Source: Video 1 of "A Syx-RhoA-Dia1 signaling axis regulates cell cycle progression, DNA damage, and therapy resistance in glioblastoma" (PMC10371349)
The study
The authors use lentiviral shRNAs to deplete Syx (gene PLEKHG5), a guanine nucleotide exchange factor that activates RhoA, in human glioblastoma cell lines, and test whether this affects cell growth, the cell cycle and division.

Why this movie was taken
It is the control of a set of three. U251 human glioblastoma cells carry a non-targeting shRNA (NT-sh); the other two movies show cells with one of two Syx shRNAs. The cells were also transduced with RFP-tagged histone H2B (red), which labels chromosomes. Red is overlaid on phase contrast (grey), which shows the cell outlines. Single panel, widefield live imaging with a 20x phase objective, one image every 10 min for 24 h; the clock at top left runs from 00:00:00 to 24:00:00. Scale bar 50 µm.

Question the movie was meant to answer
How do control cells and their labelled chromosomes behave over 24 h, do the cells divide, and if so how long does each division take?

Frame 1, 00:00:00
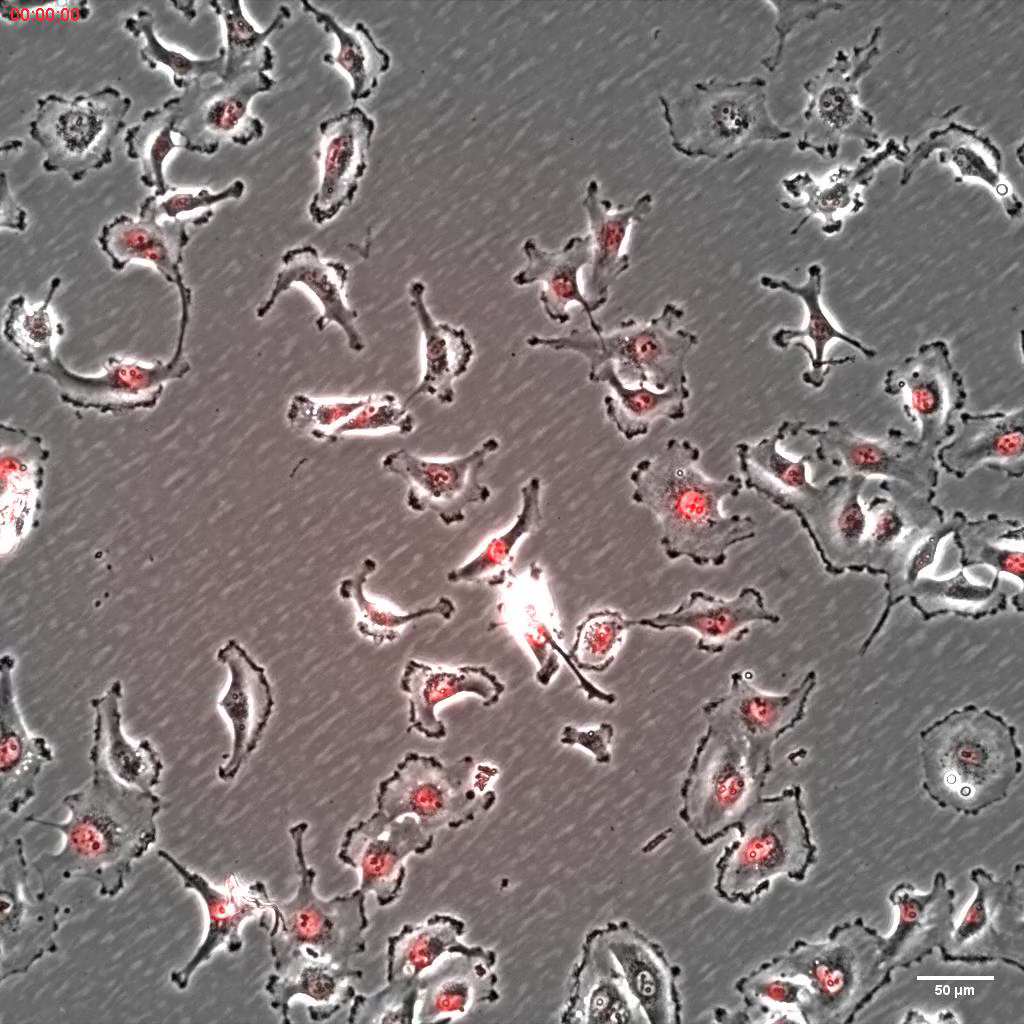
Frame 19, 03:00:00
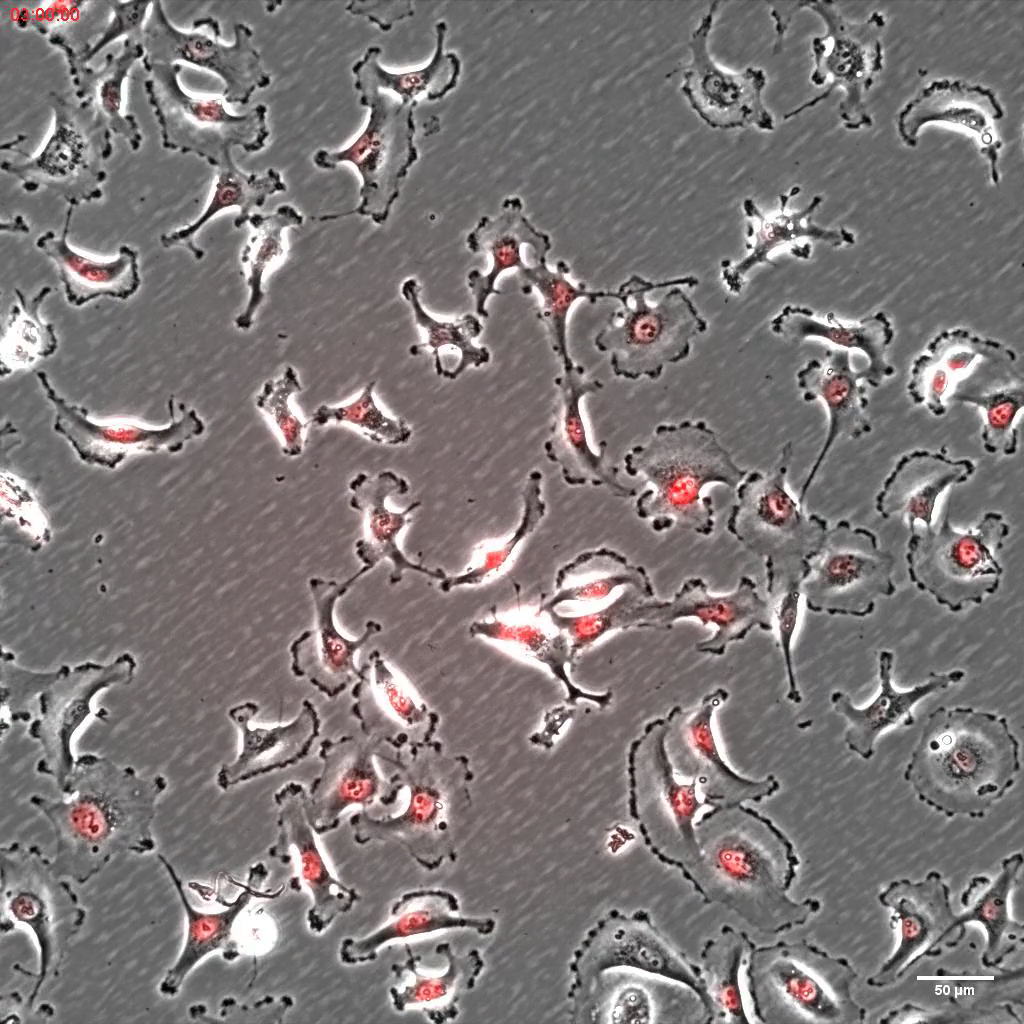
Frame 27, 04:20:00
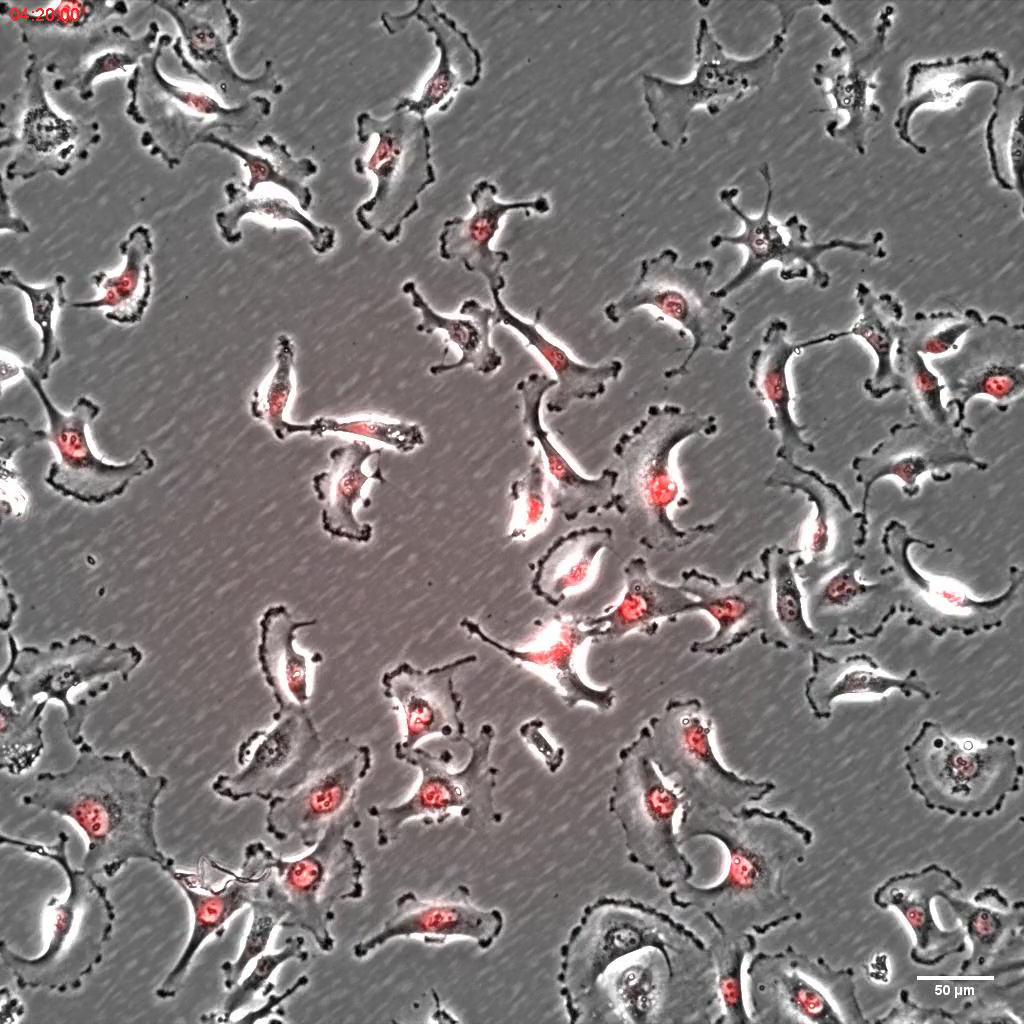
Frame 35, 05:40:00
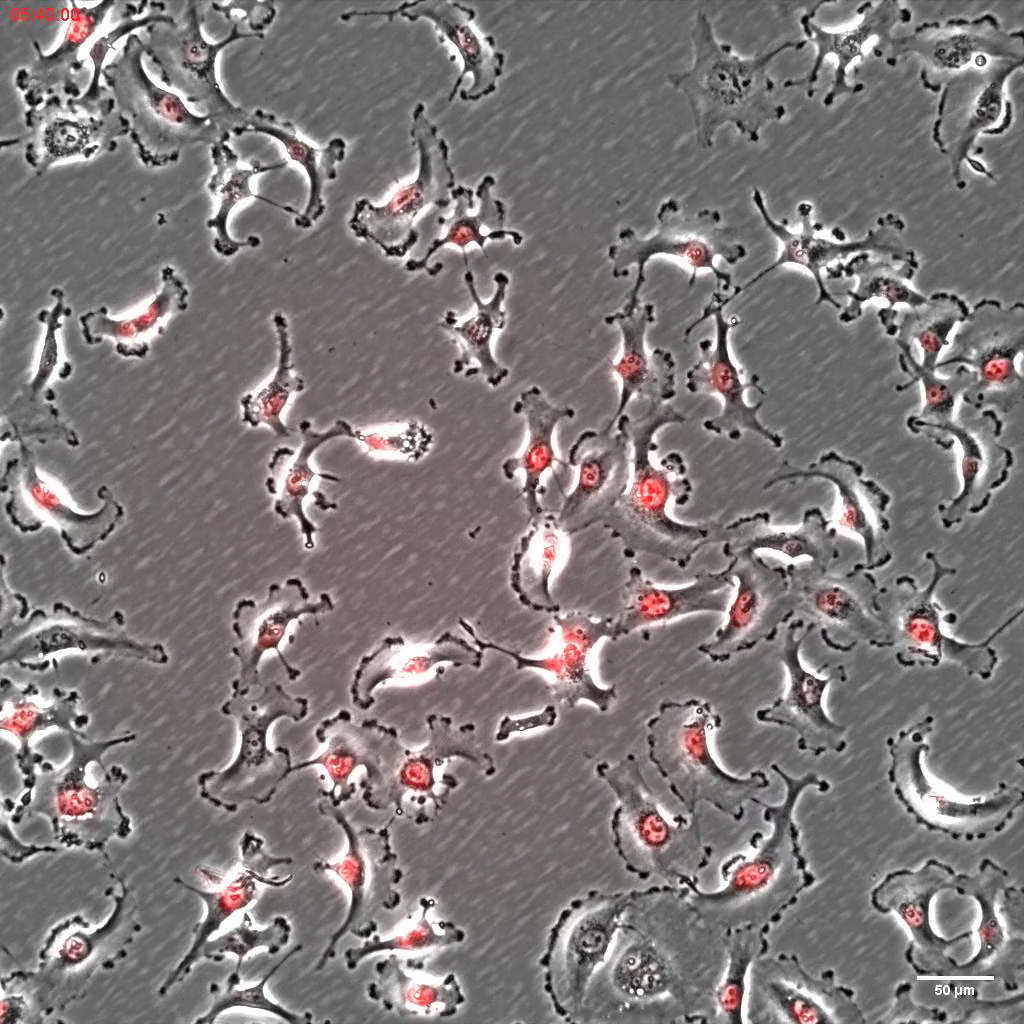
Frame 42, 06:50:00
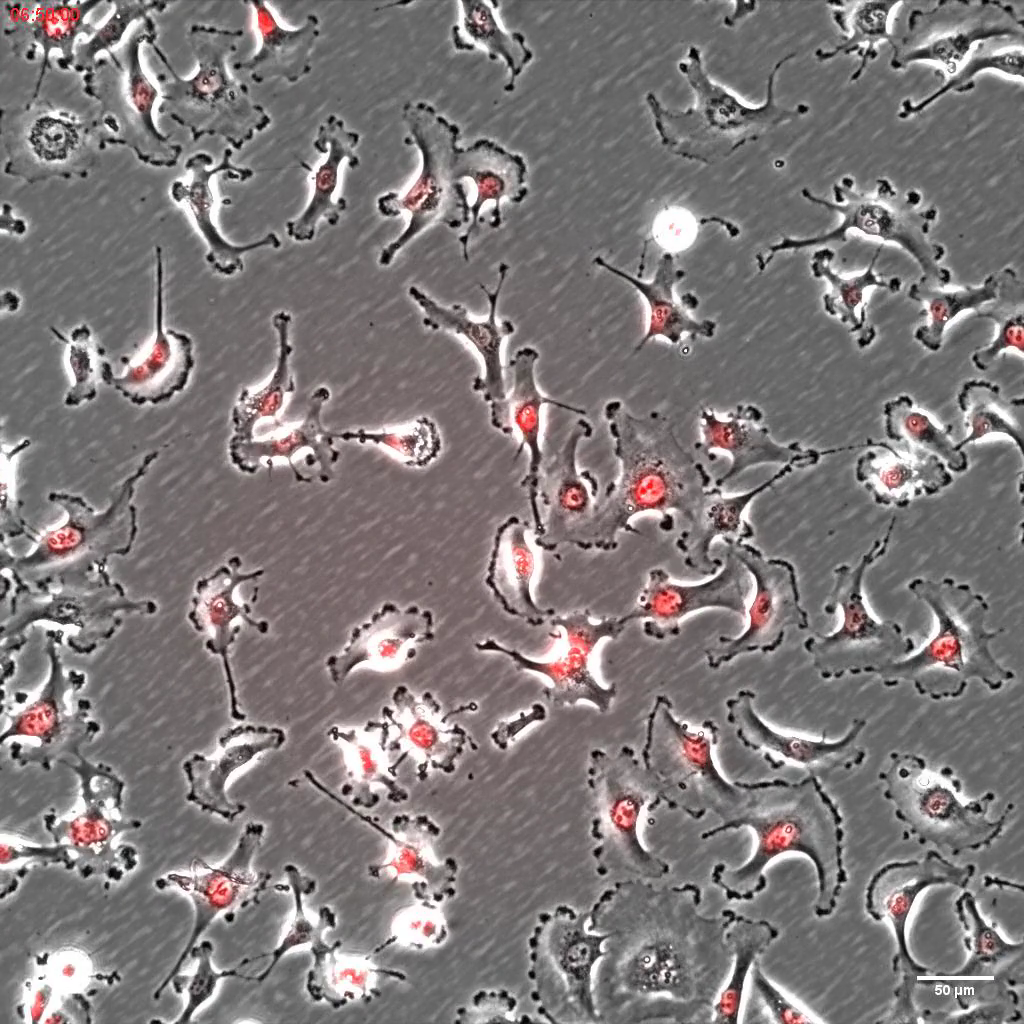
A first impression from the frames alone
An apparently anucleate fragment contracts and respreads repeatedly, then seems to stay rounded. Frames show: a dumbbell or rod with ruffled ends collapses into a bead near 02:30, 06:30, 09:00 and 10:10, and recovers its rod shape after the earlier collapses. From about 10:50 I mostly see a granular, refractile round body in this area, and it is still there at 24:00, though crowding makes its identity less certain. Known: cytoplasts cut off from a nucleus can stay motile and contractile for hours. Inference: this natural cytoplast runs recurrent actomyosin contraction without a nucleus, then fails. If so, the transient contractions of whole interphase cells need no nuclear or cell-cycle signal.

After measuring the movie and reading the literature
Probable nucleus-free cell fragment repeatedly collapses and respreads
In one film, one small piece of a brain-tumour cell, probably without a nucleus, shrank abruptly six times in about ten hours and spread out again after the first five; one small cell with a nucleus in the same film behaved in a similar way.

No DNA stain and no test of myosin, RhoA or adhesion exists for this object, so both its lack of a nucleus and the cause of its collapses are inferred. What follows concerns one object in one movie.

The object, just below the bright central mass, does collapse and respread. I looked at every frame and outlined it in frames 1-66. It snaps short six times: 02:20, 03:40, 05:10 (partial), 06:30, 09:00 and 10:10. The first reader missed two. At 06:30 its length falls from 81 to 48 px in one 10-minute frame, and it is a rod again within 20 minutes. It respread after five of six. Two smaller length dips, at frames 36 and 49, look like one end fading and are not counted. Nothing happens to the whole field at the six events. After 10:10 it blebs and half-spreads, becomes a refractile leaf and finally a round body, which is the same object.

Is it without a nucleus? Probably, at about 75%. Its red signal equals background, yet an unlabelled whole cell nearby reads the same, so histone label cannot decide. Better evidence is its size, 2178 px against 3047 px for the next larger isolated cell, and no nucleus in phase when flat, where an unlabelled cell shows one clearly. Its birth predates the movie.

What drives it? A fibre marks the end that let go in two of six collapses, and the axis turns in three of six. That suits a two-ended crawler losing its grip, about 60%, but four of six show no such fibre. One nucleated daughter cell shrank twice in a similar way, the second time only weakly in length. I have no rate for other nucleated cells; three other regions gave no clear case. Four of five intervals are 70-90 minutes, but regularity is within chance once respreading time is allowed (p=0.08-0.34). Neighbours are close at two or three events.

The reader's wider claim, that contractions of whole cells need no nuclear or cell-cycle signal, is not tested here. Why respreading stops is unknown.

Neither knockdown movie gave a second example, but they are sparse and were sampled. The source paper used the movies to score mitosis; Figure 2, the text passages and video legends do not mention it. Cytoplasts that spread and keep normal mechanics are known, and oscillating cell fragments are cited in a check. What remains new is one spontaneous U251 example.

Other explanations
1. A very small nucleated cell without H2B label, about 20%. For: unlabelled whole cells exist and match its red reading (20 on 17). Against: smaller than every other isolated cell, no phase nucleus when flat.

2. Intrinsic contractile timer of about 80 min, about 15%. For: 4 of 5 intervals are 70-90 min, and the fifth (150 min) contains a one-ended dip at frame 49. Against: six events; p=0.08-0.34 with a refractory time; a further dip at frame 36 breaks the spacing.

3. Contact with neighbours triggers collapse, about 15%. For: a neighbour is close in 2 of 6 (frames 55, 62), and near the tip just before a third (frame 23). Against: isolated in 3 of 6 (frames 15, 32, 40).

4. Dying cell or apoptotic body: under 5% for the first 10 h, since it ruffles and respreads; plausible for the later part.

5. Focus, stage or light artefact: under 2%, no field-wide change at the events.

6. Late round body is a different object: under 3%, seen in every frame, though template correlation is weak at shape changes.

Rivals 2 and 3 concern mechanism and can hold whether or not it has a nucleus.

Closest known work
Nearest opened: PMC7500557 (in part). REF52 and HT1080 cytoplasts made by drug and centrifuge spread and keep their mechanics; it cites earlier work that polarization and 1D/2D migration persist without a nucleus (Goldman 1973; Graham 2018). Same: a nucleus is dispensable. Differs: induced, nearly whole cells, no collapse cycle followed. Left as new: only a spontaneous example in U251 cells, one object with six collapses over 8 h and later loss of respreading.

PMC12341899 (opened in part): enucleated amoebae migrate with patterns like intact ones; reviews enucleated fibroblasts. Differs: amoeba, trajectories.

PMC2705188 (opened in part): contractions on microtubule loss; cites Paluch 2005, 'shape oscillations in cells and cell fragments', by title the closest of all. The ids I tried for Paluch 2005 and Graham 2018 did not open, so their details are unchecked.

PMC7842913 and PMC4063953 (opened in part): failed rear retraction leaves cell portions behind, a possible origin. Differs: caused by bacterial effectors.

PMC10881163 (abstract only): fibroblasts show abrupt trailing-edge retractions. Nucleated.

PMC4552846 (abstract only): cut anucleate Dictyostelium and leukocyte fragments bleb.

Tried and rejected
- First automatic outline leaked to a neighbour from frame 16; replaced by hand-seeded outlines checked by eye, which still include a neighbour in some frames from 55.
- Absence of red as proof of no nucleus: rejected, unlabelled cells match it.
- Sizing by bright halo area: inconsistent, not used; at several collapses the fragment's bright area exceeded that of the two cells I compared.
- Strict periodicity: not supported.
- Field-wide trigger: none.
- Bright-blob detector for collapses in other cells: of the six collapses here it lists frames 40, 55 and 62 among short events and not the other three; most of the 14 randomly chosen examples are mitoses or this object. It gives no rate for whole cells.
- Strips of three other regions: no repeatedly collapsing nucleated cell picked out at that magnification.
- Candidate second fragments near 720,113 (frame 49) and 724,865 (frame 121): parts of larger cells.
- Drift by phase correlation of a background patch: unreliable because cells enter the patch.

